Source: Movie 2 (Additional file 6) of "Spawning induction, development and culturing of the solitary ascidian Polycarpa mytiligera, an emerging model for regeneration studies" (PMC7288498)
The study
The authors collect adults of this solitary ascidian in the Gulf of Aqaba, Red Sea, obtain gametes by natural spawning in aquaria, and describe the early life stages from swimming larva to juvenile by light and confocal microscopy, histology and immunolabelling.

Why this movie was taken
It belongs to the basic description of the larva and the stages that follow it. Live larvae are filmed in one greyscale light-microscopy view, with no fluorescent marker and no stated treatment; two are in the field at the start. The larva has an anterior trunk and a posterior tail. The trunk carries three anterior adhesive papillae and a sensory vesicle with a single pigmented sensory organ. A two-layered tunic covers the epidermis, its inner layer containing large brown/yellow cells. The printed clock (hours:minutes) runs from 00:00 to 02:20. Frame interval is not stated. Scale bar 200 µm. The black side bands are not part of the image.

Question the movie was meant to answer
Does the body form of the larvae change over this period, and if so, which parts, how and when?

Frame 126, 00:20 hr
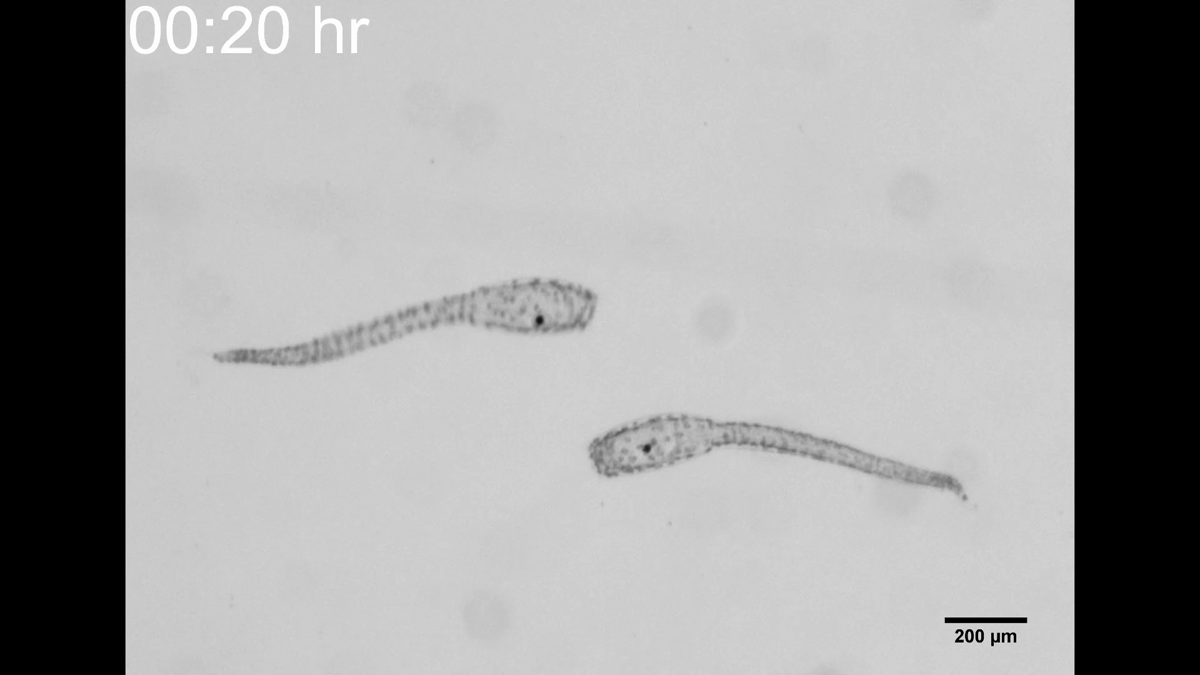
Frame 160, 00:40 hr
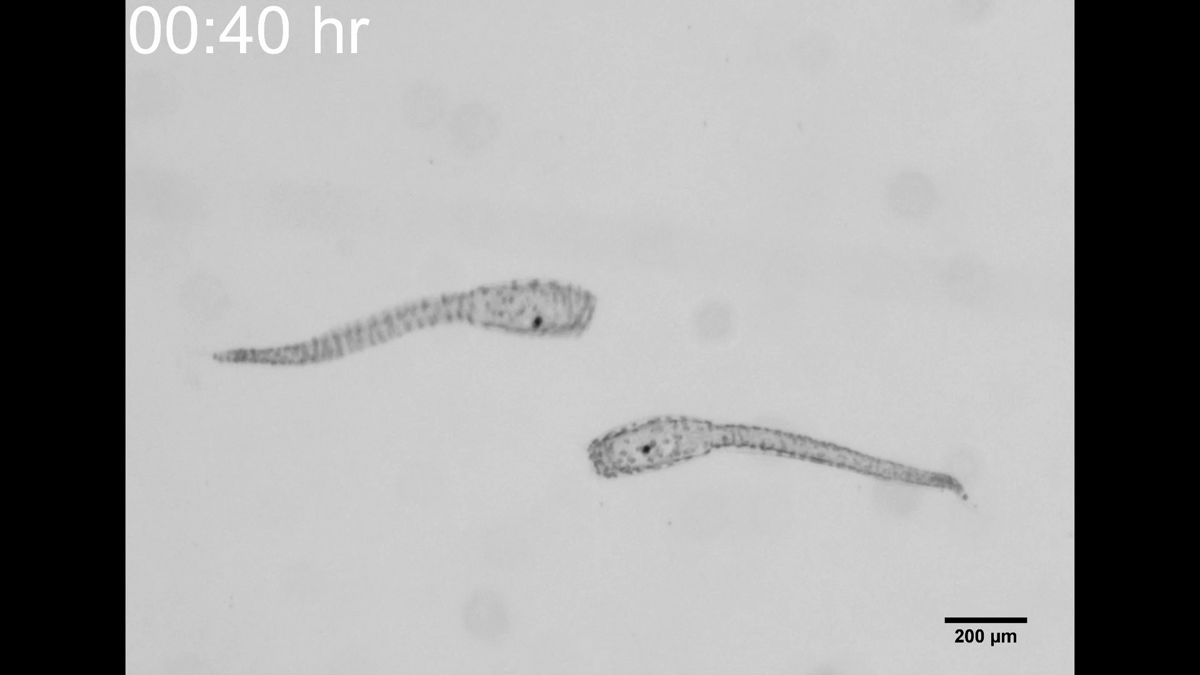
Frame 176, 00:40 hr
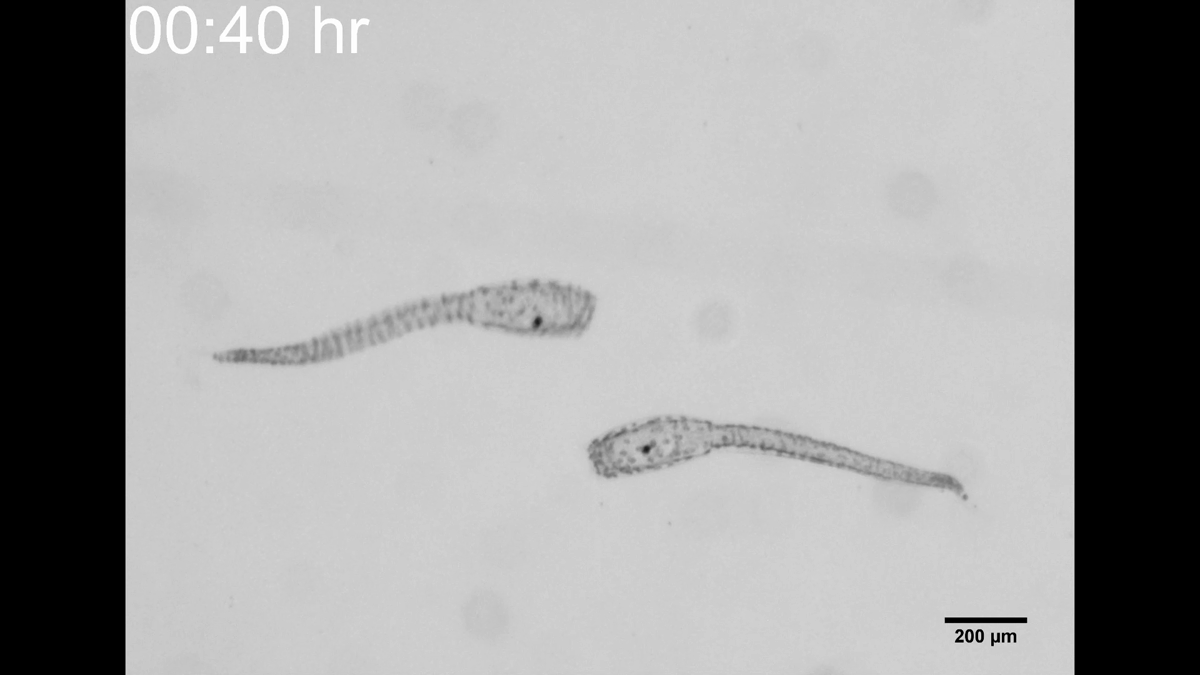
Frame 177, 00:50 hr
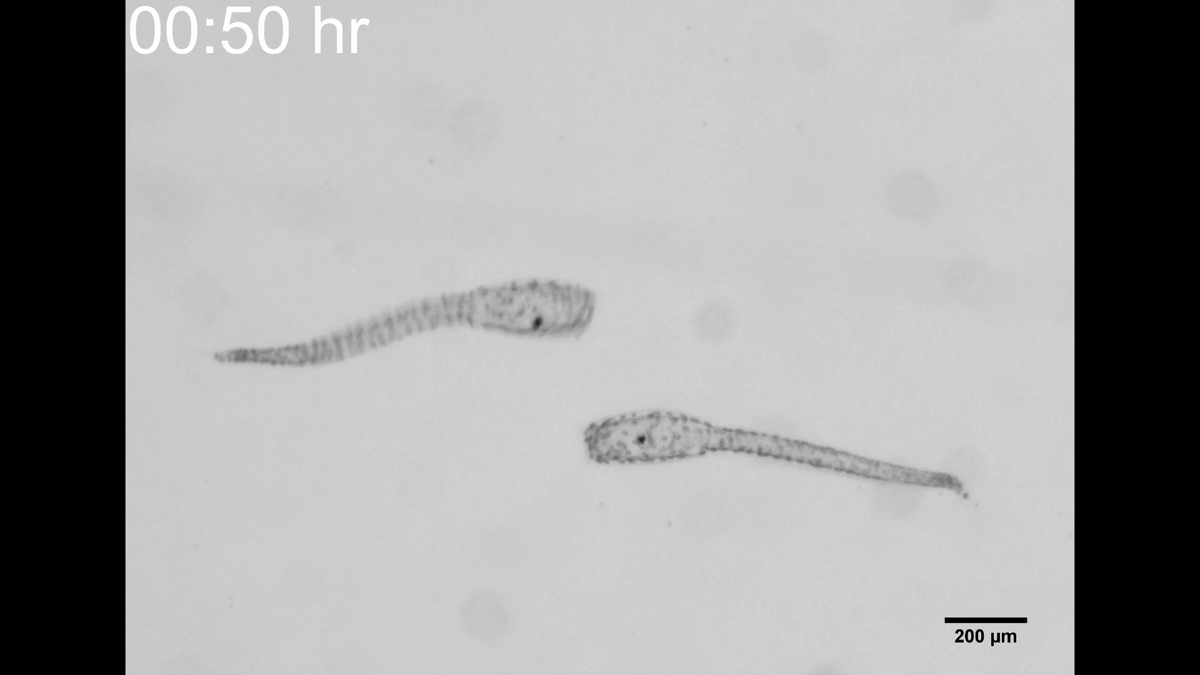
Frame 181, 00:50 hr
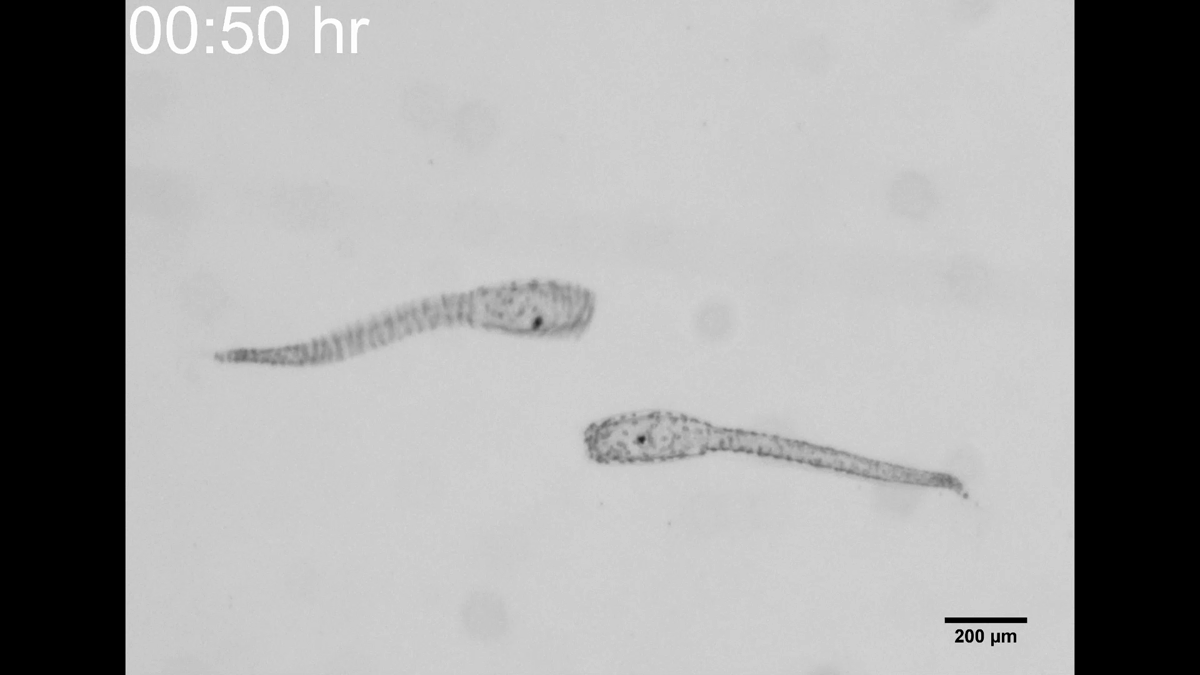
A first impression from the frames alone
Pigmented tunic cells appear to round up and stand off the front before the tail is withdrawn. Seen: up to 01:00 many marginal cells look like flat dashes lying along the body edge. At 01:20 the cells at the trunk front look curled and crowded. By 01:30, with nearly all of the tail still outside, cells over the trunk look rounder and those at the front project from the edge. At 01:40 they are bead-like, both on the trunk and in the rear cluster. The notes treat cell stand-off mainly as a result of trunk shortening, but it seems to begin earlier. Inference: the covering may change (cells rounding, inner tunic softening or swelling, epidermis pulling away) as a preparatory step that frees the body to slide inside the outer tunic. Alternatives are a slight roll or focus change, or simple crowding once shortening had begun.

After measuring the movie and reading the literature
Covering cells stand off as tail shortening starts
In the one sea squirt larva that changes shape here, pigmented cells of its coat first stand off the front in the same image in which the tail is already sliding in and slightly shorter, so the movie does not show the coat being loosened in advance.

What cannot be tested comes first. The movie has one real image every ten minutes and one larva of two metamorphoses, so events between 01:20 and 01:30 have no order. Front cell shape cannot be measured well, because only 1-4 cells separate there in the key images. The other two movies show no metamorphosing larva.

A sea squirt larva wears a clear tunic with pigmented cells in its inner layer. The first reader saw these cells turn from dashes to beads and stand off the front before tail withdrawal, and proposed that the covering loosens in preparation.

Early rounding is not supported. The larva that never metamorphoses shows the same stripe-to-bead change by eye in 1 of 15 images, when focus improves, and then reverts. Its measured aspect ratio does not follow focus cleanly, so this is a visual control only. The lower larva was swinging and defocused at 01:10, but 01:00 and 01:20 are equally sharp and still differ, so tilt has to be inferred. The paper's swimming larva already carries round cells standing clear of the body (Fig. 5b).

The stand-off is partly real. Front roughness is 1.4-3.6 µm in 9 of 9 images to 01:20, 5.8-7.4 µm at 01:30 and 12-21 µm at 01:40. Blurred images of the control reach 7-9 µm, so 01:30 alone is modest.

By 01:30 the tail was already moving in. With either patch size, 11 of 12 tail patches moved toward the trunk, the distal half by 39-46 µm. In the previous sharp pair 12 of 12 moved the other way, and 10 of 10 control patches hardly moved. The eye spot moved 14 µm forward, so part is sliding of the whole body. Length fell only about 2.5%, within the error shown by the defocused image, and a faint empty sheath lies past the tip. The trunk did not widen. Nearly all the tail was still outside, as the reader said.

The best reading is appearance from focus and tilt up to 01:20, then stand-off in the same image as the first withdrawal, in 1 of 1 larva. That withdrawal causes it is untested. A lead shorter than ten minutes is possible; in Ciona, backward movement of trunk epidermis precedes tail regression.

Fig. 5k shows the end state; the passages read do not discuss timing. Interest is low. Focus stacks every few seconds in many larvae would settle the order.

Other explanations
1. Preparatory change of the covering before withdrawal (cells round, tunic softens or swells). For: order within 01:20-01:30 is unresolved; the front looks different at 01:20 at equal sharpness. Against: no roughness rise at 01:20, no rounding trend, no trunk widening, tail already moving in at 01:30. About 12%.
2. Focus or tilt at 01:30 as well, with real stand-off only at 01:40. For: upper-larva roughness overlaps 7 µm; the trunk-face pattern changes with bending already at 00:50. Against: 01:20 and 01:30 are similarly sharp and blur lowers the measure. About 15%.
3. True rounding of cells only at 01:40, by crowding or release of tension. For: beads, front aspect 1.23 and 1.10 at 01:40-01:50. Against: 3 front blobs per image; cells are already round in swimming larvae. May coexist with the main reading.

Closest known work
PMC7288498 (opened in passages): same movie; Fig. 5k shows the end state and Fig. 5b round, stand-off cells before metamorphosis; nothing found on timing.
PMC7578030 (opened in passages), nearest outside paper, Ciona: the first observable change, before tail regression, is backward movement of the posterior trunk epidermis; tail bends at the trunk-tail junction at early absorption. Same: trunk covering changes around the start of tail loss. Differs: epidermis, not pigmented tunic cells; no front stand-off in the passages read.
PMC11988888 (opened in passages), Styela: fast tail regression, contraction and tissue rearrangement; nothing on tunic cells rounding in the passages read.
PMC8965075, PMC10986139: search openings only, not opened.
Left as new: only that stand-off is first measurable in the image where withdrawal has begun, in 1 larva.

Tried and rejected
Aspect ratio as a rounding test: too few front blobs (1-4 in the key images) and not cleanly tied to focus. Length alone: confounded at defocused 01:10. First displacement run suggested a steady gradient to 49 µm at the tip; the denser run narrowed this to 39-46 µm distally, nearly rigid, with shortening mainly in the proximal half. Eye-spot position as a roll index: 0.53-0.63, no clear roll. A 12 µm slide of the eye relative to surface cells (r 0.79): single-cell tracking passed only the eye itself, so left unclaimed. One-threshold roughness was repeated at three.

